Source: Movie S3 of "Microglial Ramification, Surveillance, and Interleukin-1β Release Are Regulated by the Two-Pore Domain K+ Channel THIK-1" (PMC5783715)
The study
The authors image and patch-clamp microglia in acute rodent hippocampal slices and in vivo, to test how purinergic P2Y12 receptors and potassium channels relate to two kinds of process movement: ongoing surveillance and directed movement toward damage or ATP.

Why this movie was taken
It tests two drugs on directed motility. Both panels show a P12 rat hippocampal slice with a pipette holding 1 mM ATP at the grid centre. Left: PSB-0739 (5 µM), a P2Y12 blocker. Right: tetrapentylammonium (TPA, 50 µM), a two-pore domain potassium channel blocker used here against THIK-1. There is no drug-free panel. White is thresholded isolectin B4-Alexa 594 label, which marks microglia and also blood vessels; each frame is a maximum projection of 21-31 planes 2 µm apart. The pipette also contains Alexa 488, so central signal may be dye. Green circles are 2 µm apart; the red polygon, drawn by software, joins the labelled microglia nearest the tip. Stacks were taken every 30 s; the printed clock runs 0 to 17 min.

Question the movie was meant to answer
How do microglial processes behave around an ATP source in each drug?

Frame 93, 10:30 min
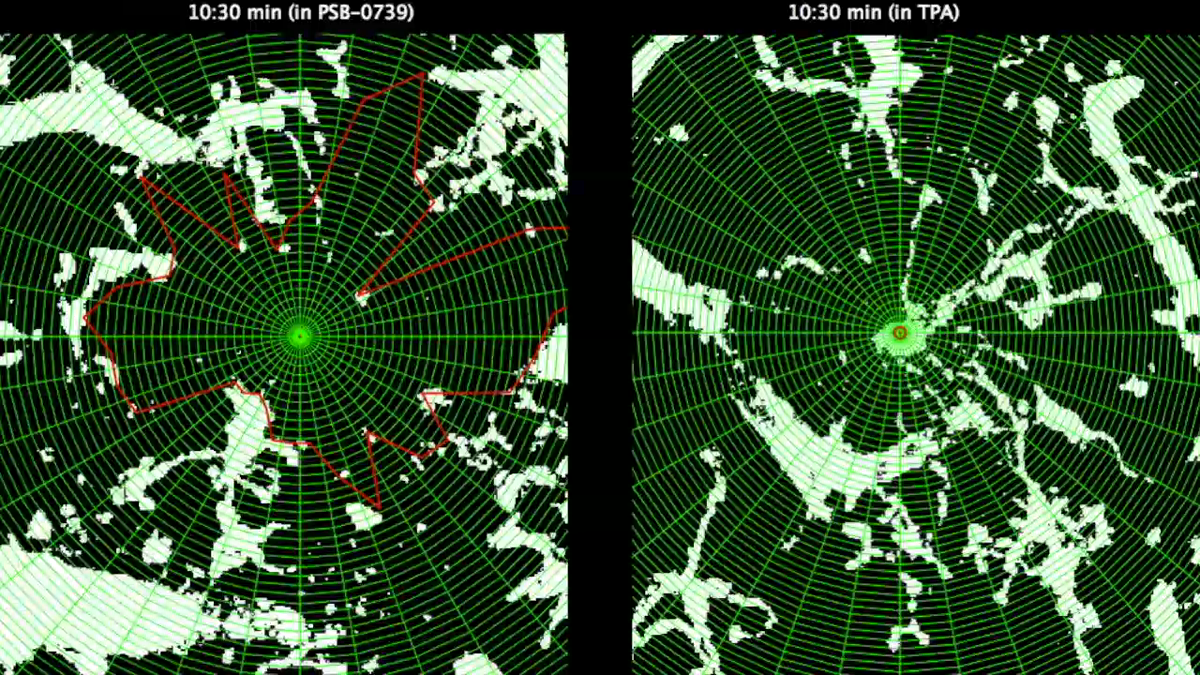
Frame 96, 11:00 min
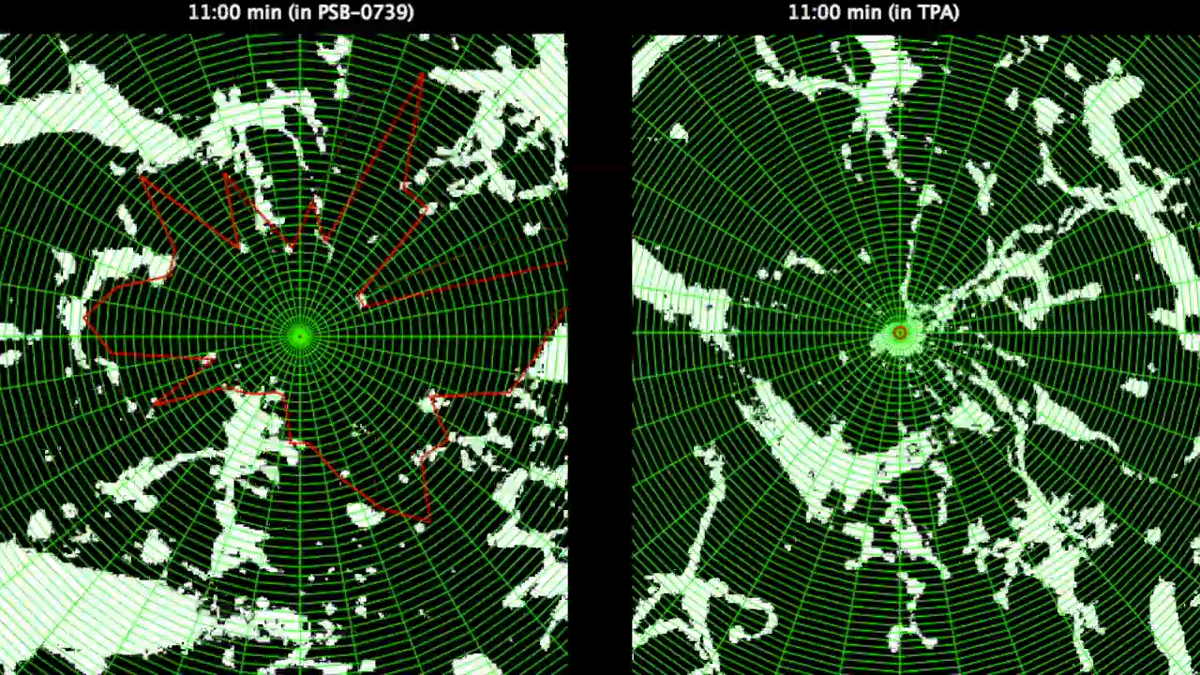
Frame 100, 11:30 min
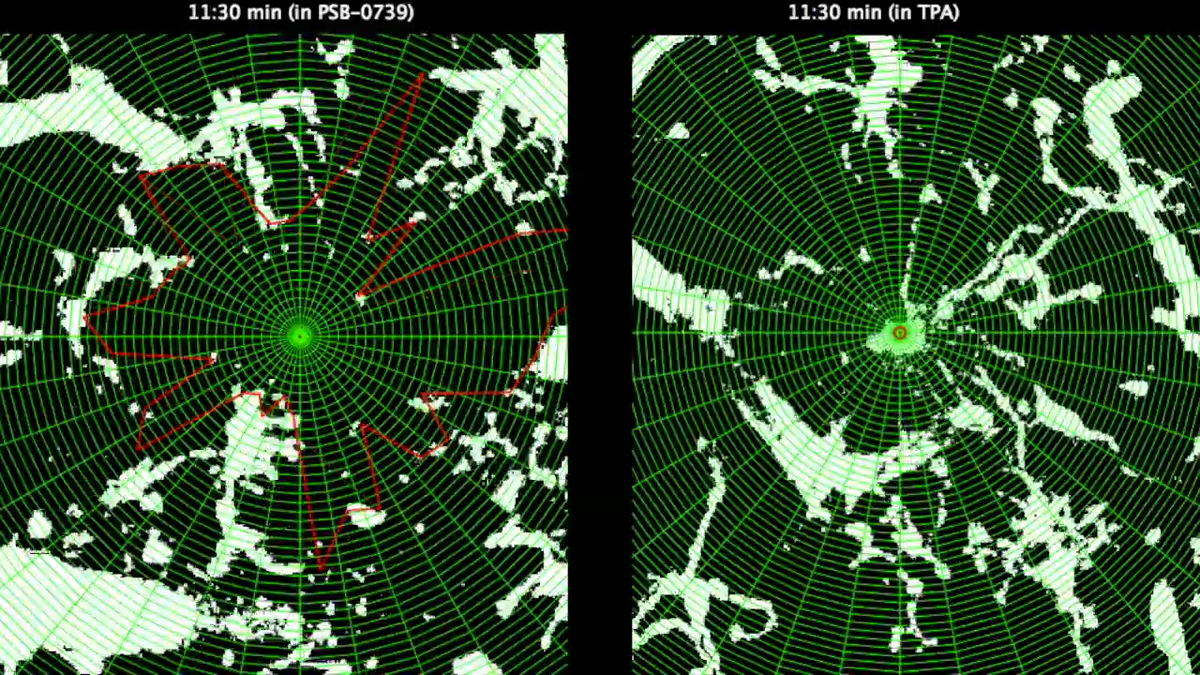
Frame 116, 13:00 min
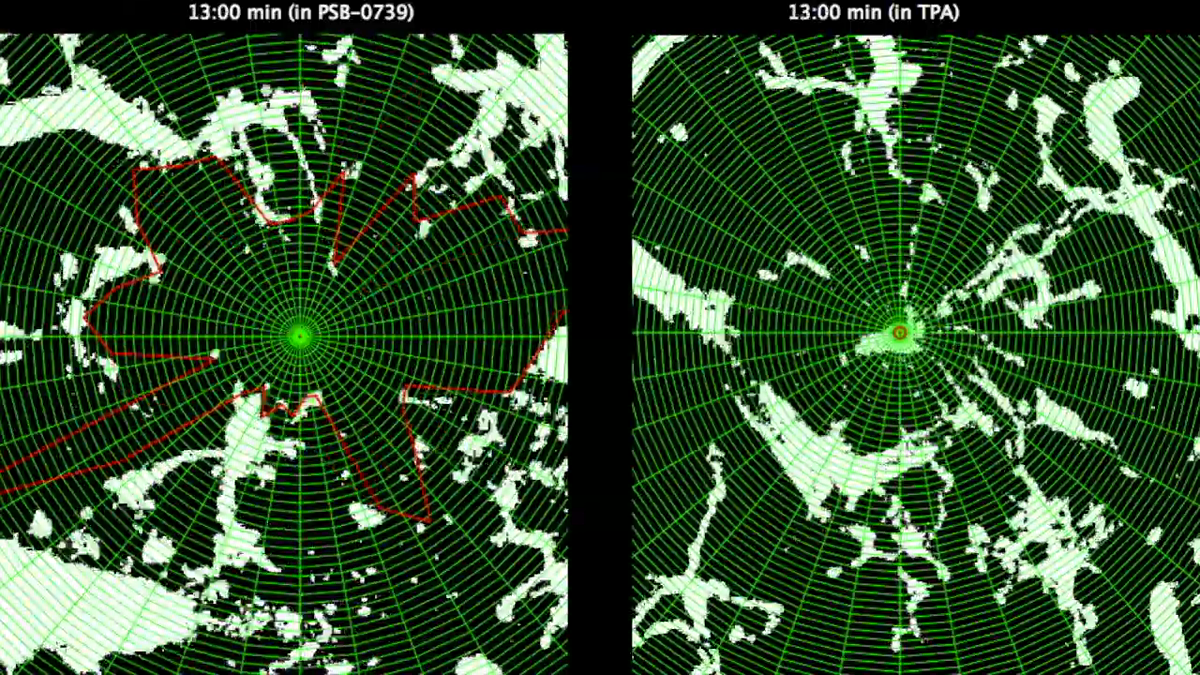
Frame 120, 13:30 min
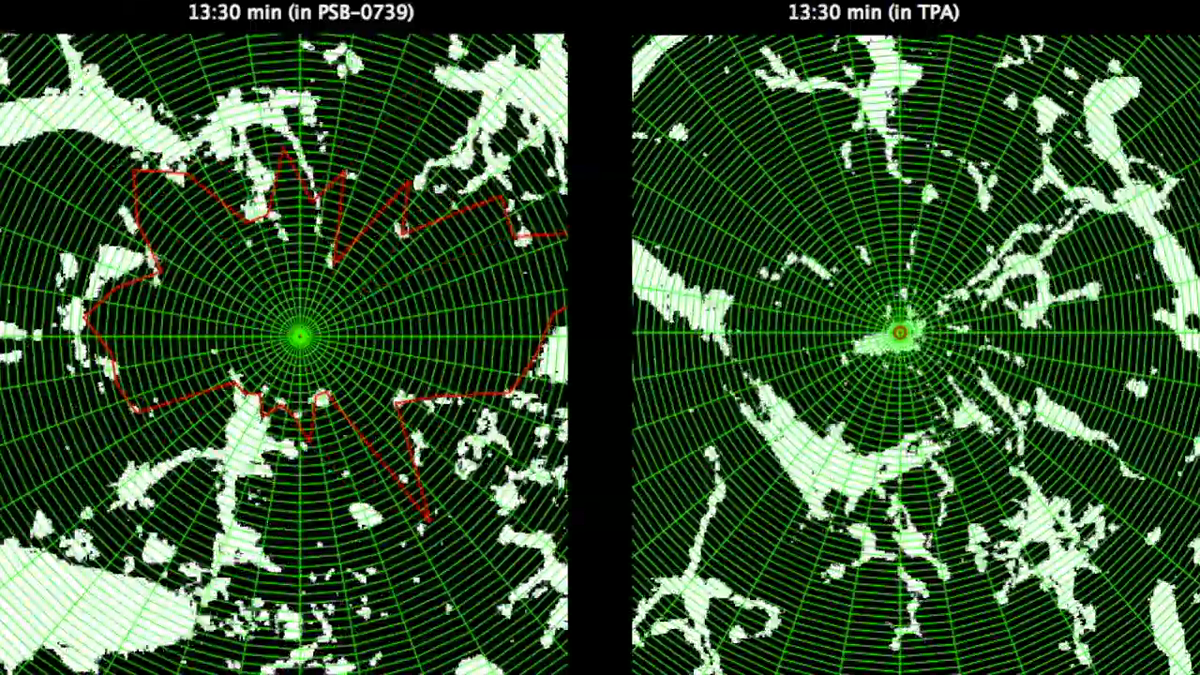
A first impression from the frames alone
The gathered patch outlasts its visible connections to the cells that built it. Frames: label fills the zone around the tip at about 07:00 and then condenses. From about 10:30 the inner ends of the radial shafts fade to beads. By 14:30-17:00 a dense patch sits at the tip with an almost empty annulus around it, and only scattered beads lead outward. Inference: the shafts may be tethers thinned below threshold, with the tips still attached. Alternatively, microglia may have left membrane behind (shed or fractured process ends or vesicles), or pipette dye may make up much of the late patch. These options matter because the notes call this 'retention', which assumes the tips still belong to living processes. The overall drop in labelled area in both slices favours thin tethers plus fading.

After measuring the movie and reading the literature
Gathered patch looks cut off; attachment unresolved
In one black-and-white movie the patch of microglial tips at an ATP pipette comes to look cut off from its cells, probably because thin, fading stalks drop below the display threshold, but no image of that slice after 10 minutes shows whether they are still attached.

Microglia send processes towards ATP and their tips crowd around it. The first reader saw that in the TPA slice the crowd outlasts its visible links to the cells, and asked whether the tips are still attached.

The test that would settle this, unthresholded images of this slice at 14-17 min, cannot be run, because the paper's figure stops at 10 min. What follows is one slice.

The picture is as described. Between 10 and 17 min the zone 12-20 µm from the tip loses about 69% of its label, the zone at 45-65 µm about 5%. From 14:00 the patch reaches no further than 18 µm, even with 2 µm gaps bridged or late frames pooled. It also shrinks to about 110 µm² and spreads left, along the pipette. Dye is unlikely to be the main signal: the TPA centre is blank at the start, the PSB centre nearly blank from 8 to 14 min, and Figure 3B shows the patch in lectin colour.

The case for attachment is indirect. Figure 3B shows faint threads from patch to cells at 10 min, and the movie was median-filtered and cut at a hand-chosen level. In both drug-free sequences (2 of 2) label moves inward: the tip brightens while the annulus dims, from 71 to 43 after laser damage and from 57 to 24 around ATP, and static structures change by 8% or less.

One measurement went against me. I thresholded the laser sequence to the same starting coverage as the TPA slice. Its patch stayed connected in 6 of 6 late frames. Using the lower coverage reached by the TPA slice after fading, reach shrank to 21-27 µm, still beyond the TPA value of 17 µm; near-complete isolation needed a far stricter cut. Thresholding alone is therefore not enough. Fading must contribute, as the reader said, or the TPA stalks really became thinner, withdrew or broke. Thread alignment was weak and the connectivity null was beaten at only some thresholds.

I put dim, thinning stalks plus fading below threshold at about 60%, real withdrawal at 18%, and severed membrane at 12%. Cause and cytoplasmic continuity are untested. The paper's clear-area measure cannot see attachment, and its supplements do not address it. Thickened process ends near injury are already described (PMC4424843). The practical lesson is that this thresholded movie cannot show that processes detach, or that they are retained.

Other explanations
1. Stalks genuinely withdrawn, with some material staying at the tip, about 18%. For: real fall of the raw annulus in 2 of 2 drug-free sequences, by about 40% (laser) and 58% (ATP); matched thresholds do not isolate the laser patch, so something beyond thresholding may occur in TPA. Against: tips gain as the annulus loses.
2. Shed or severed process ends, about 12%. For: complete isolation from 14:00, not repaired by pooling, and a check. Against: Figure 3B threads at 10 min. Nothing after 10 min excludes it.
3. Uniform bleaching alone, about 6%. For: total mask area falls 0.267 to 0.200 in TPA and 0.270 to 0.228 in PSB; thin structures keep 31% and thick 82% of pixels even beyond 45 µm (includes movement); the paper admits bleaching. Against: loss is steeper near the tip. As a contributor, fading is likely: raising the laser threshold from 41 to 69, which mimics the coverage loss, shortens the reach.
4. Pipette dye as the main late patch, about 4%. Against: TPA centre 0.00 within 8 µm at 0 min; PSB centre 0.00-0.04 within 5 µm from 8 to 14 min; Figure 3B shows the patch in lectin colour. For: faint red-channel speckle over the control pipette barrel and late leftward growth along the pipette.

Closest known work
Nearest: PMC5783715 (source, opened): same slice, same convergence, threads visible at 10 min in Figure 3B; apparent disconnection not discussed.
PMC4424843 (passages opened): process ends near a laser injury thicken into bulbs and spread to the site (citing Davalos 2005), with gradual bleaching; in vivo, no ATP pipette, no THIK-1 block.
PMC6916289 (passages opened): complete convergence on an ADP pipette or laser site, scored as clear area; no passage on attachment found.
PMC7798195 (passages opened): laser site surrounded by pseudopodia, imaged to 24 min; no passage on stalk thinning found.
PMC11473597 (migrasomes, abstract only): analogy for shedding.
Left as new: only the unreported isolation of the thresholded patch after 13-14 min in one slice, most likely a display effect.

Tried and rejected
Matched-threshold simulation: against a pure threshold account. Pooling late frames: no reconnection. Flicker: 32-34% of lost pixels reappear at 8-20 µm against 51% further out, so loss near the tip is more lasting than flicker. Radial-fibre fraction: only 0.55 to 0.60 (laser) and 0.52-0.59 (ATP), too weak to support threads. Ring-rotation null: not beaten at thresholds 35 and 100 in the last laser frame. Connectivity in the drug-free ATP slice: uninformative because a process lay at the tip from time 0. Thickness-class survival from 7:00: biased by continuing inward movement, so ring totals from 10:00 were used. First control measurement failed on the circle centre and was redone.

